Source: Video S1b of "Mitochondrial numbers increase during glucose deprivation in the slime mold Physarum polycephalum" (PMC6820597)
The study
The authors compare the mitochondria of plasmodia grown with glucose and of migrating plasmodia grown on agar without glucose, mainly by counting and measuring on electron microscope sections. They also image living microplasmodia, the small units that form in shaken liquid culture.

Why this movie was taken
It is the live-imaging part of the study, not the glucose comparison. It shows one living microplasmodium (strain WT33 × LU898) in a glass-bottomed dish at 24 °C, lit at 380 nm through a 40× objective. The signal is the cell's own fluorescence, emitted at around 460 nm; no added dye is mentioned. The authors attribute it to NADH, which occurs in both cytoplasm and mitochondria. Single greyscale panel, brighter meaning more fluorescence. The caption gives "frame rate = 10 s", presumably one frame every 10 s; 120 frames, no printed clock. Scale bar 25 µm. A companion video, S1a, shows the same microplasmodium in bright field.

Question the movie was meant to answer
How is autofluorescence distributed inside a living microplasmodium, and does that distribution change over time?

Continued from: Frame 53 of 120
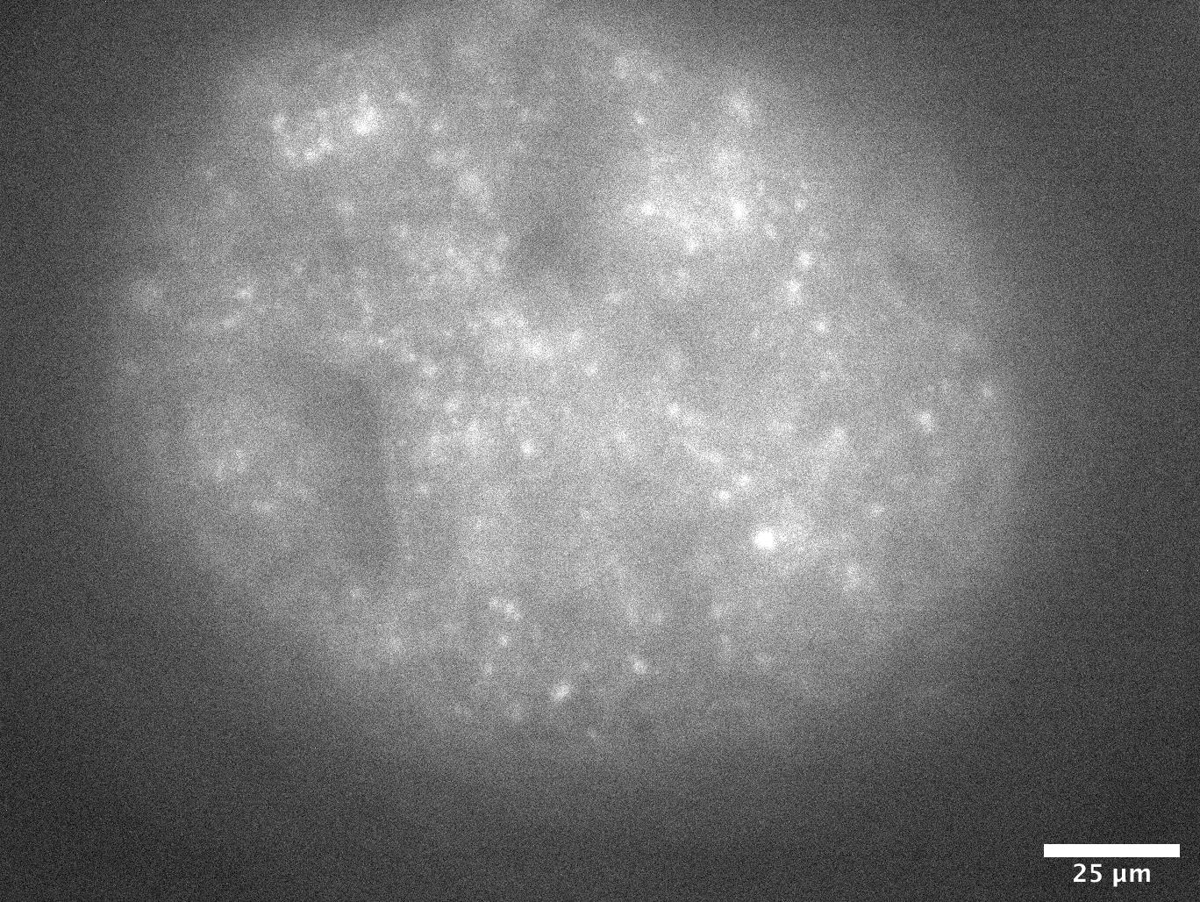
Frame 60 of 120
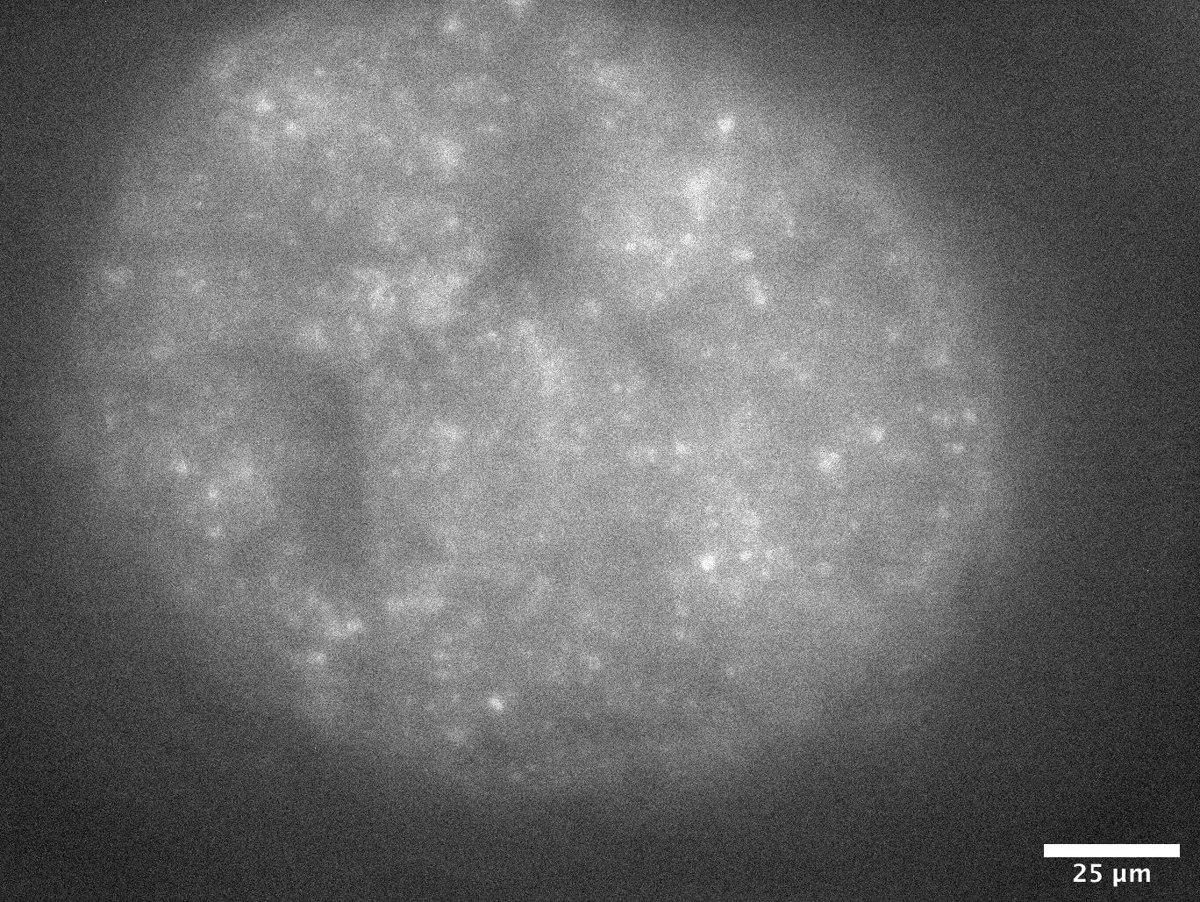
The contraction rhythm slows here: the smaller lobe's side stays squeezed for roughly half a minute before cytoplasm rushes back. Its margin creeps in a few micrometres and the lower margin retracts slightly, while the larger lobe's far margin also draws in about 4 µm, so the lobes are not simply alternating. In the last 20 s the side then pushes out by roughly 12 µm and the lower margin by nearly as much. This lobe was last full about 90 s ago, longer than my 40–60 s estimate and nearer the usual Physarum period, though it is one cycle.

The intense granule, a lower granule and those beyond the gap shift about 8–10 µm toward the swelling margins. The gap moves with them, so calling its borders anchored was too strong. The far margin stays put, so drift alone is not enough; the cell probably flattens again, or cytoplasm enters this plane.

The cell and its surroundings dim together as it widens, so thinning, focus or illumination could explain the fall without NADH oxidation.

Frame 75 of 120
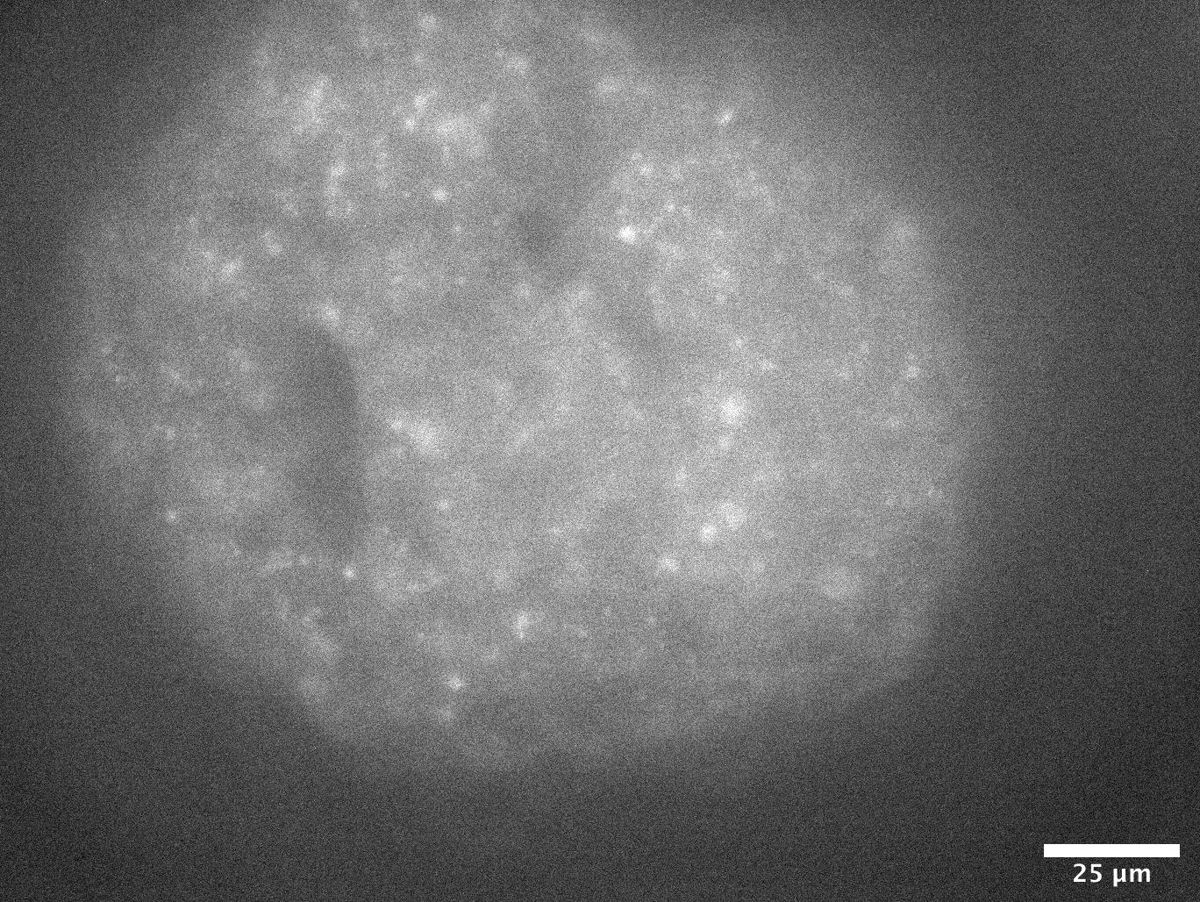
The contraction cycle continues at the new, slower pace, and the cell now shrinks and swells almost as one unit. The smaller lobe's side and the lower margin reach their fullest about 10 s in, draw in by roughly 10 µm over the next minute, then refill; fullest states are about 100–110 s apart. The larger lobe's far margin follows the same course, only slightly later. Visible area falls and regains about a sixth, so cytoplasm probably moves out of and back into this plane. At the end several margins draw in together, the far margin by about 7 µm.

The dim gap shifts and tilts with the side, then returns. A bright spot stays at its tip for about 100 s, suggesting organelles lodged against a membrane-bounded pocket. Two clusters, one beside the gap and one in the larger lobe, hold position within about 5 µm over the last 50 s. The intense granule oscillates by about 5 µm with the margins. These organelles probably sit in gel-like or eddying cytoplasm, although faster shuttling between frames could be missed.

The outline becomes more angular, probably from uneven cortical tension. Diffuse fluorescence shows no clear net change, so NADH appears broadly steady.

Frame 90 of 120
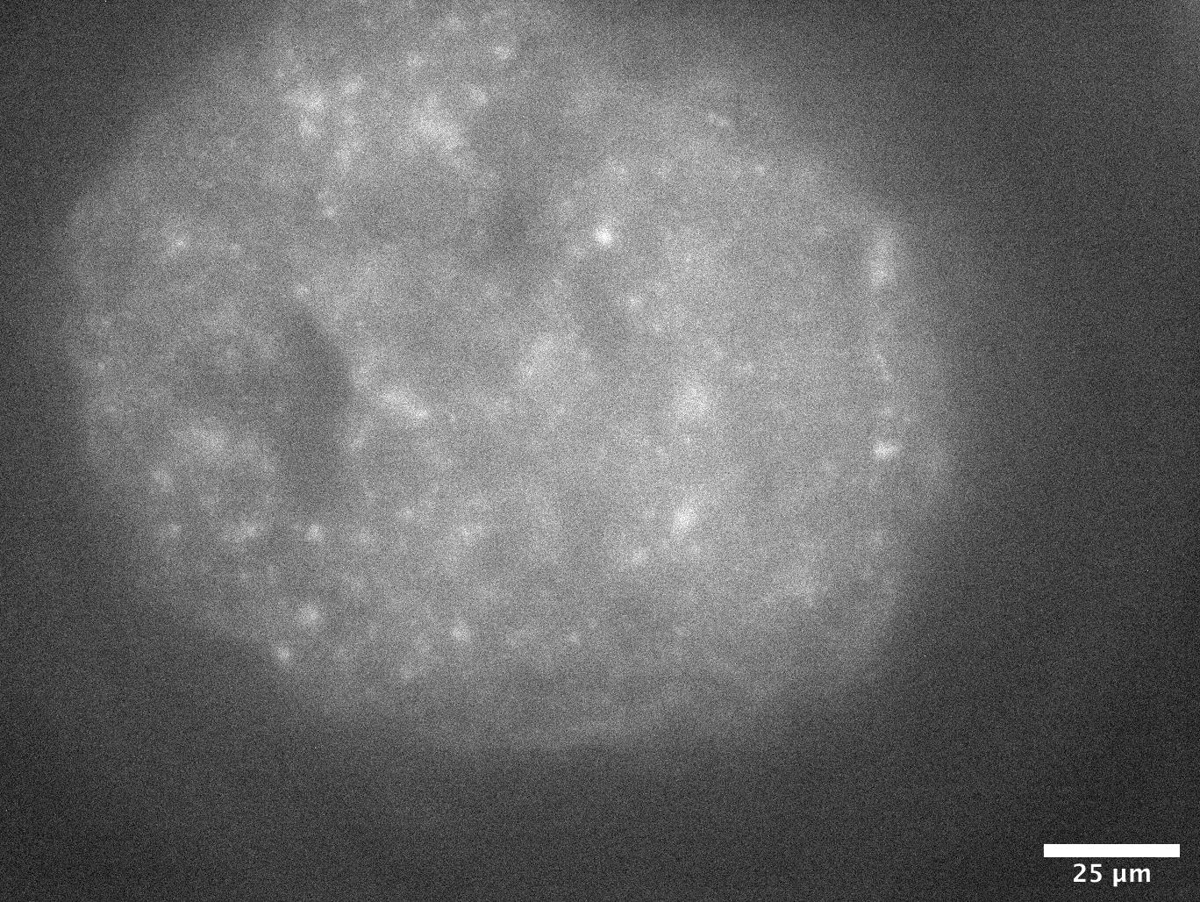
The cortex first yields on several sides together, then tightens, while the deeper cytoplasm stays largely in place. About 80 s in, the smaller lobe's side stands roughly 4–6 µm farther out, with the lower and far margins also extended. The lower margin pulls in about 8 µm over the next 20 s, and the side has drawn back 20 s later. By the end the side is filling again as the far margin retracts. Near-synchronous widening again suggests flattening or cytoplasm entering this plane, so a wave rotating around the outline alone does not fit.

A bright granule below the notch stays within about 5 µm throughout, as does the gap's inner wall, and a smaller-lobe cluster moves little more. One outer granule rides inward about 8 µm with the far margin but scarcely slides along it, so it is probably held in cortical gel. These repeated positions strengthen the case for gel-like regions, though faster streaming could pass unseen.

The larger lobe ends brighter than the smaller, which thickness could explain; NADH shows no clear cell-wide change.

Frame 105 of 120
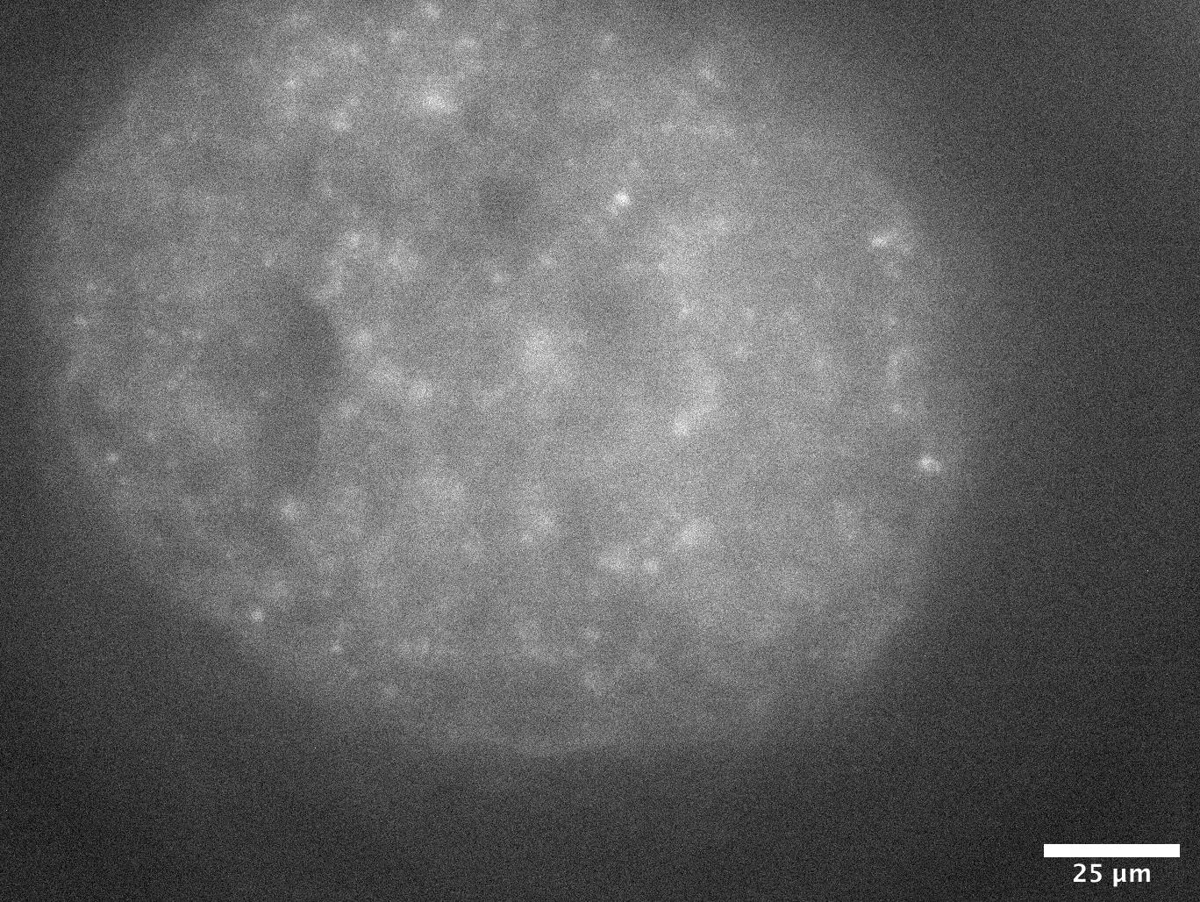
The cortex runs through one clear contraction cycle and then yields on nearly every side, leaving the microplasmodium rounder. The smaller lobe's side first holds slightly swollen, then draws in about 6–7 µm within 20 s as the lower margin retracts, while the larger lobe's far margin stays out. About 30 s later the side is refilling and the far margin has pulled back, a staggered order compatible with exchange between the lobes. Both then advance together, and the notch becomes shallower, suggesting cortical relaxation plus flattening or inflow from outside this plane.

An outer granule in the larger lobe again rides with its margin, out about 9 µm, in 6 µm and out again, supporting attachment to cortical gel. Clusters beside the gap and in the cell centre end within a few micrometres of their starting places, so the deeper cytoplasm shows little net transport.

The smaller lobe ends full but rather dim, weakening my rule that brightness follows filling. Thinning could explain that without local NADH oxidation.

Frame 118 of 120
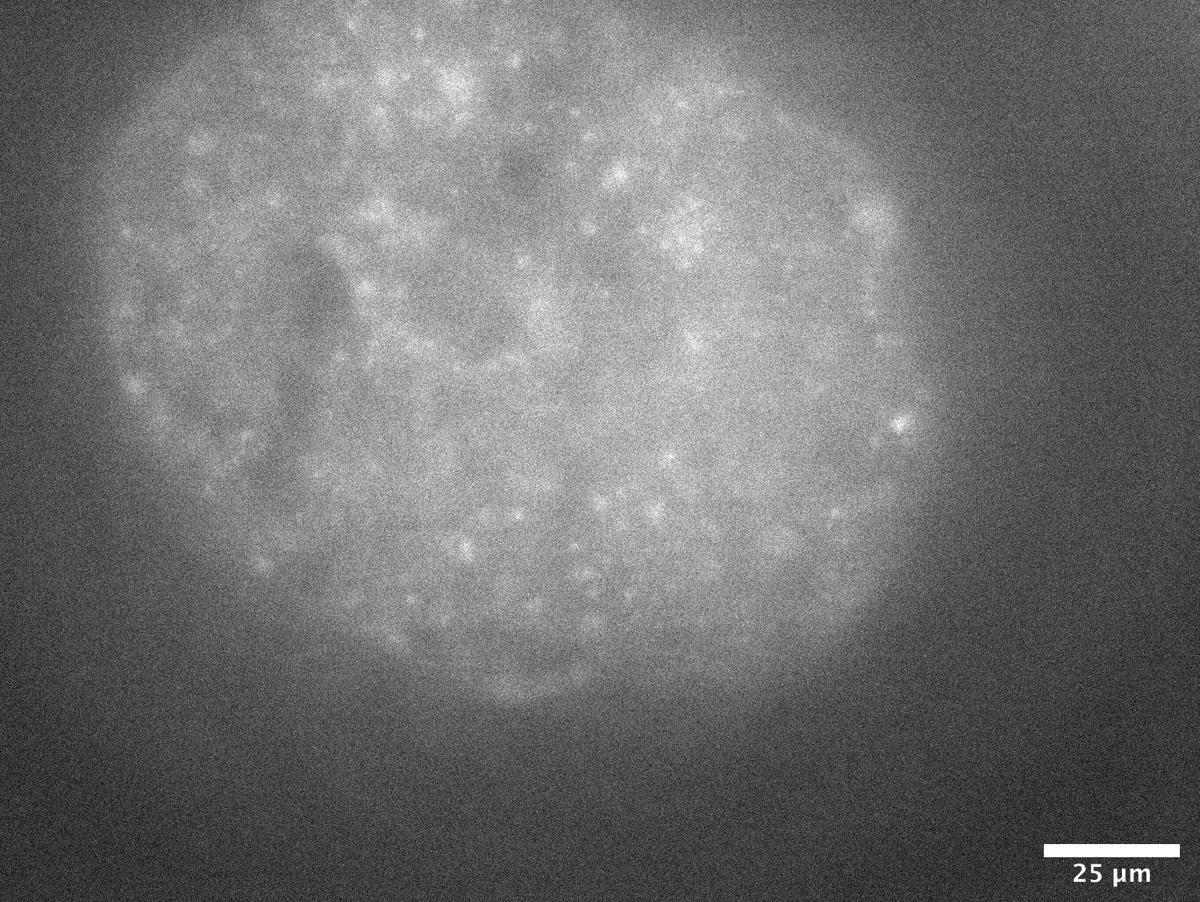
The cortex tightens, yields and tightens again around most of the visible cell, so the microplasmodium ends narrower. The smaller lobe's side draws in about 8 µm in the first 20 s. The larger lobe's outer granule moves inward about 6 µm more gradually, trailing the side by roughly 20 s, which still fits a travelling contraction. After staying drawn in for about 40 s, the side refills, then retracts about 9 µm in the last 20 s as the lower margin pulls in by 7–8 µm. Its fullest states are about 110 s apart, again within the usual Physarum period.

Cytoplasm probably moves into other focal planes or the upper part of the cell beyond the field. Deeper clusters shift 4–6 µm that way, so some whole-cell displacement is likely. The dim gap persists but narrows, as a deformable pocket would.

Cell and surroundings brighten together at the end. Thickening, stray light or illumination could explain this, so a rise in NADH cannot be inferred.

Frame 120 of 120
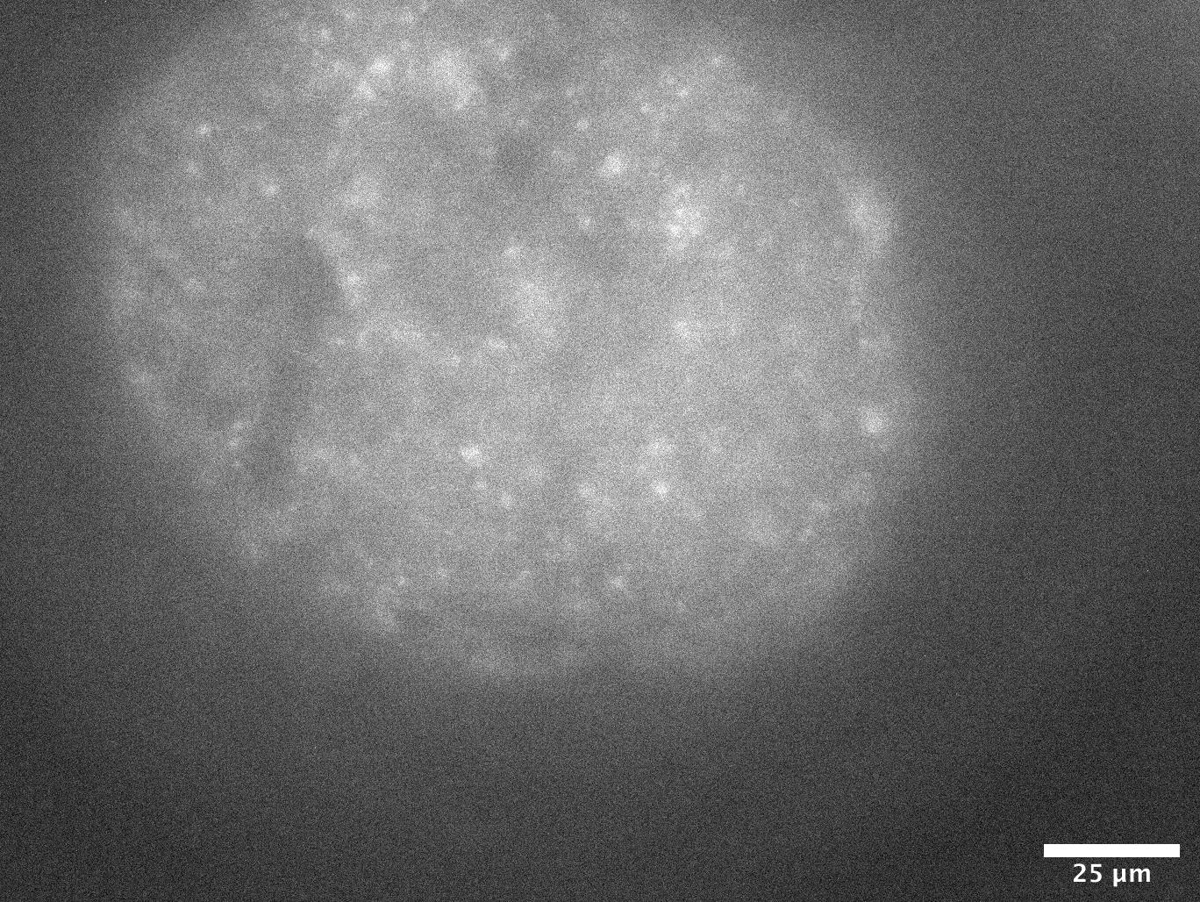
The contraction continues into the opposite side of the cell. The smaller lobe's side, already drawn in, moves only about 1 µm, while the outer granule on the margin farthest from the dim gap rides inward about 5 µm in two even steps. This order again fits a contraction travelling around the cortex. The lower margin also retracts about 5 µm, mostly in the first 10 s. Deeper clusters shift only 2–4 µm, toward the upper part of the cell and the gap, so some whole-cell displacement is mixed with squeezing. One lower granule seems to travel about 15 µm in 10 s, then slows, yet its neighbours move much less; this is either a narrow stream or a different granule coming into focus.

The gap persists as a longer, clearer furrow, supporting a lasting infolding or vacuole. Fluorescence does not clearly change. Over about 20 minutes, diffuse signal and spots persist and are rearranged by contraction and flow, with no net NADH change that can be separated from thickness, focus or illumination.

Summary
The microplasmodium is one multinucleate cell. Its actomyosin cortex, known from other Physarum work, probably contracts in rhythm and squeezes fluid endoplasm between regions. From about 3 to 8 min, the lobe beside the dim pocket and the larger lobe alternately swell and retract by about 4–13 µm every 47 s on average. Swelling passes from the lower margin to the smaller lobe's side and, about 5 s later, its top, as a travelling contraction would predict. Granules probably travel up to about 30 µm in 10 s. At about 8 min the pattern changes: until the end, nearly all visible margins swell and retract almost together, about every 105 s (fullest near frames 51, 61, 72, 83, 94, 105 and 116), and at first the visible area rises and falls by about a fifth. Cytoplasm therefore probably moves in depth as the cell flattens and thickens. Some clusters then hardly shift relative to their surroundings, suggesting gel-like regions. By 19 min 50 s, the pocket lies about 40 µm from its starting place and the outline has shifted less; slow migration, rotation or stage drift could contribute.

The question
The movie answers this partly. Autofluorescence fills the cytoplasm diffusely, with dozens of brighter 2–4 µm spots and a persistently dim pocket (frames 1, 25, 60, 120). Its distribution changes within 10–20 s as granules and cytoplasm move (frames 20–27, 35–41). Until about 8 min the filling lobe brightens and the draining one dims; afterwards this link is weak, and the whole cell tends to dim as it spreads and brighten as it contracts (frames 48–62). Both diffuse signal and spots persist for 20 min, although the spots stand out somewhat less by the end. The movie does not show a separable NADH change: one-frame steps of about 11–24% at frames 5, 26, 41 and 53 are shared by the surroundings, so illumination or exposure probably changed, and thickness and focus vary too. It also cannot assign spots to mitochondria, since no marker identifies them and many mitochondria are probably unresolved.

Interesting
First, the rhythm roughly doubles its period at about 8 min as it changes from alternating lobes to near-synchronous squeezing (frames 18–47 against 51–116). Antiphase and travelling patterns are known from Physarum droplets [PMC4057197] and microplasmodia [PMC6688797], and periods of about 34 and 68 s coexist in one mesoplasmodium [PMC6478327]. I am confident of the change, but its cause, perhaps attachment to the glass or light stress, is a guess. Faster three-dimensional imaging, calcium imaging, varied light dose and myosin inhibition could test it.

Second, a dim pocket, sometimes joined to a furrow, lasts throughout while tilting and narrowing (frames 1, 60, 120). In the companion bright-field movie it is a smooth, sharply bounded compartment inside the cell, partly subdivided, with no visible opening at the margin. This favours one or more vacuoles over an infolding or thin cytoplasm. I am moderately sure. A membrane dye plus an extracellular tracer would show whether it opens outside.

Third, some clusters and rim granules keep their places while others probably stream (frames 23, 75–105), and spots are modestly more clustered around frames 41–60 than at the start, returning to near-random spacing by about frame 91. Gel-like regions or flow may hold or gather organelles for a time; I am moderately sure of retention, less sure of clustering. Mitochondrial dye, emission spectra and fast particle tracking could test this.

